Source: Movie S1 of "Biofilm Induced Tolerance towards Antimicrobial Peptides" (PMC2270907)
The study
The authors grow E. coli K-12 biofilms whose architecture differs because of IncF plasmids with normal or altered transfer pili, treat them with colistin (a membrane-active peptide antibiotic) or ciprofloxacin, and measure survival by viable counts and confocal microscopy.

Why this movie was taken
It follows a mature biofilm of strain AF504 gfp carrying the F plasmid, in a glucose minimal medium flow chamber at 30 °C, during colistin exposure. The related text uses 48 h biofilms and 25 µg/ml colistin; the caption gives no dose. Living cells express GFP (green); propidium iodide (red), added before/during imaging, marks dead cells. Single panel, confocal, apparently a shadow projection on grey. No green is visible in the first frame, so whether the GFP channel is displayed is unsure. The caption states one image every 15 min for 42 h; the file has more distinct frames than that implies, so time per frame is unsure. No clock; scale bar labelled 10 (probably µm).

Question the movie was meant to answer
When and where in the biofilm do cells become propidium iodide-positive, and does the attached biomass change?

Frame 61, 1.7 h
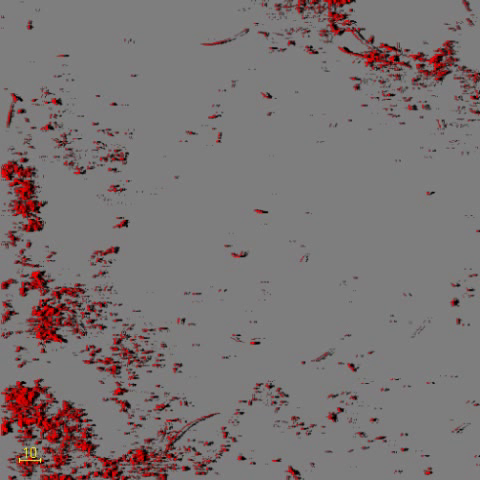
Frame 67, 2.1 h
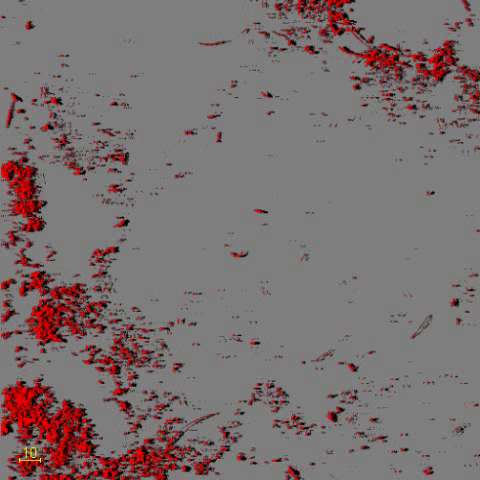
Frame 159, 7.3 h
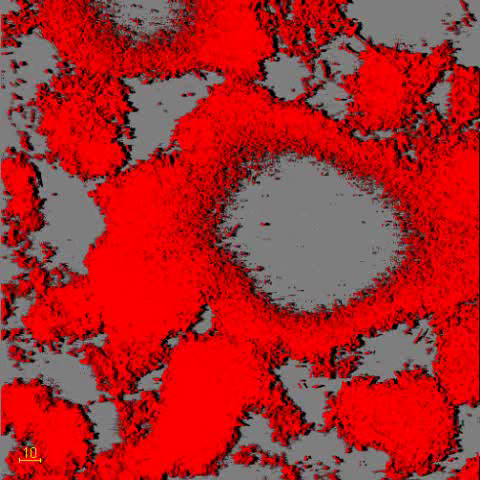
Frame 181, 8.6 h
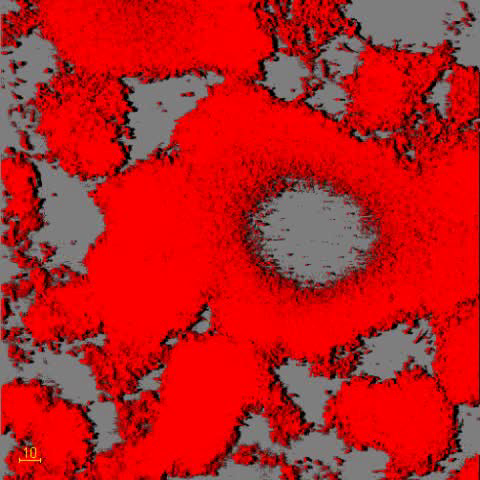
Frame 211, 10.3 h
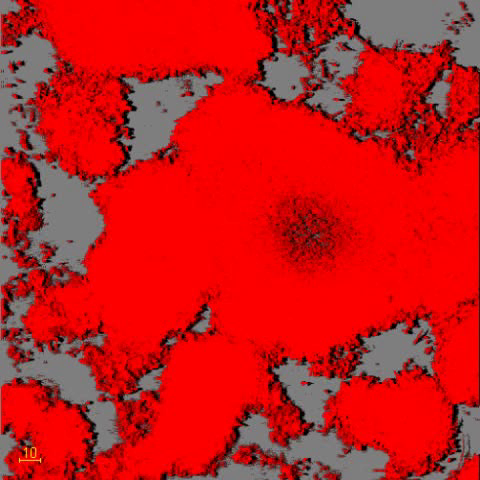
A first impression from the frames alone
Propidium iodide front moves outside-in at about 9-10 µm/h and does not slow with depth. Seen: a stained rim forms by about 3.5-4.7 h and closes on an unstained core. From the contact sheets the core is very roughly 140 µm wide at 4.7 h, 120 at 6.0 h, 80-85 at 7.2 h, 55 at 8.6 h and 37 at 9.6 h. Established: a freely diffusing small molecule crosses such distances in minutes, and a planar front limited only by diffusion and binding should slow as it deepens. In P. aeruginosa flow biofilms, colistin is known to kill the less active interior while active outer cells can survive, which is the opposite order. Inference: colistin may be soaked up by lipopolysaccharide, with converging geometry cancelling the slowdown. Alternatively the front may carry itself: once rim cells die they stop consuming oxygen and glucose, so the next layer wakes and becomes killable. The stain order need not equal death order.

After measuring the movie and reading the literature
Dead-cell stain closes inward without slowing
In the two largest bacterial clumps of one colistin-treated biofilm, a dead-cell stain closes in on the middle at a steady pace that speeds up at the end, while four smaller clumps fill faster than that pace predicts, so a drug soaked up by rounded clumps may explain it, but the cause was not tested.

Colistin is a charged peptide that binds the outer membrane of E. coli; propidium iodide marks cells whose membranes have failed. The first reader saw a red rim close steadily on an unstained core and asked whether the front might drive itself. No test of cause exists here: one movie, no dose, glucose, oxygen or dye-only control, and no colony heights.

What is seen holds up. The main core shrinks from 58.4 µm radius at frame 121 to 12.5 µm at frame 201 and is gone by 207. That is 11.2 µm/h at the caption's interval, 9.8 µm/h on the labelled clock. It does not slow, and accelerates near closure. The partly visible upper colony does the same, so the front is in 2 of 2 large colonies.

It is not a general speed. In five of five centres in four smaller colonies the middle stains at most 1.0 h after the earliest quarter of the margin at the main cut-off, where constant speed expects 1.2-1.7 h.

I favour, at about 45%, colistin being soaked up layer by layer in a rounded colony. A spherical shrinking-core law fits the core better than a line (AICc -100 against -79) and the needed drug capacity is plausible. Several measurements go against it. The fitted radius of 82-92 µm exceeds the measured 54.7 µm, and 62-68 µm fits worse than a line. With the fitted radius, size scaling predicts 2.4 h where the main colony took 4.7 h. The expected fast entry is missing at two of three margins. Simulations on the outline gain little.

A nutrient-gated front (about 20%) is known in immobilised E. coli, and low-dose polymyxin killing needs metabolism, reportedly not above 10-50 µg/ml. Graded tolerance (about 20%) is suggested by Fig 5C, where a basS-dependent reporter is already on in the core before colistin.

Stain order is an imperfect guide to death. Fig 3B has green cores up to the red rim at 6.5 h, but basS cores in Fig 4B are neither red nor green at 24 h, and the display is thresholded.

The source paper already reports killing from edge to inner part and cites this movie. Only the kinetics and size comparison are added. Dose series, added glucose, a basS time series and dye entry into killed colonies would decide.

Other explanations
1. Nutrient- or metabolism-gated death front (the reader's self-carrying front), about 20%. For: PI death fronts limited by glucose consumption in immobilised E. coli (PMC13066622); polymyxin B at 4 µg/ml spares stationary E. coli without glucose (PMC12578643); no initial fast entry at two margins. Against: that paper cites metabolism-independent polymyxin killing above about 10-50 µg/ml, and the related text uses 25 µg/ml (dose in the movie unstated); smaller colonies fill too fast for one constant-speed wave, though small colonies may have no starved core, so this is not decisive.
2. Graded tolerance, about 20%, may add to any other. For: yfbE-gfp, a basS-dependent LPS-modification reporter, is green in the core and not the rim of an F+ colony and absent in basS before colistin (Fig 5C), which mirrors the stain order; smaller colonies may lack it. Against: the whole projected core stained in the end; no basS time series.
3. Slow dye entry, or faint stain below the display threshold, about 12%. For: Fig 4B basS cores are neither red nor green at 24 h, so unstained need not mean alive. Against: Fig 3B at 6.5 h has GFP filling the core up to the red rim, and Fig 3C a large colony is red throughout. The required dye-only test on killed colonies does not exist.
4. Drift, file or cut-off artefact, about 3%: slope survives three definitions and a second colony.

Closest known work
PMC2270907 (source, opened): nearest; same movie and already reports edge-to-centre killing. Left as new: only speed, lack of slowing, end acceleration and the faster filling of smaller colonies.
PMC13066622 (opened): sharp travelling PI death front in GFP E. coli in hydrogel, shown with fosfomycin plus three other antibiotics; colistin is listed in Methods, but I did not see its result and the supplement was not opened. Differs: millimetre planar matrix, nutrient controls, no flow biofilm.
PMC12578643 (passages): polymyxin B lethality needs metabolism at low dose; planktonic.
PMC6298785 (passages): E. coli absorb and retain LL37, sparing others; dilute culture.
PMC7819359 (passages): labelled colistin poorly enters P. aeruginosa ex vivo biofilm; no kinetics.
PMC6482146 (search abstract only): PI can understate viability in adherent E. coli.
Classic biocide shrinking-core biofilm papers were searched for, not retrieved.

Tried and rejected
Constant speed as a general law: fails in 5 of 5 centres in four smaller colonies. An earlier count of four colonies of 20-23 µm was wrong: two peaks lie in one colony. Planar law: worse than a line; cylinder law: needs 125 µm. Early radius-squared estimate using the fitted 82 µm: fails for the main colony, 2.4 v 4.7 h. 75% red cut-off: leaks before frame 131. Two simulation scripts failed; complete rerun in a check. Left margins stain about 1 h earlier: flow direction unknown, not interpreted.

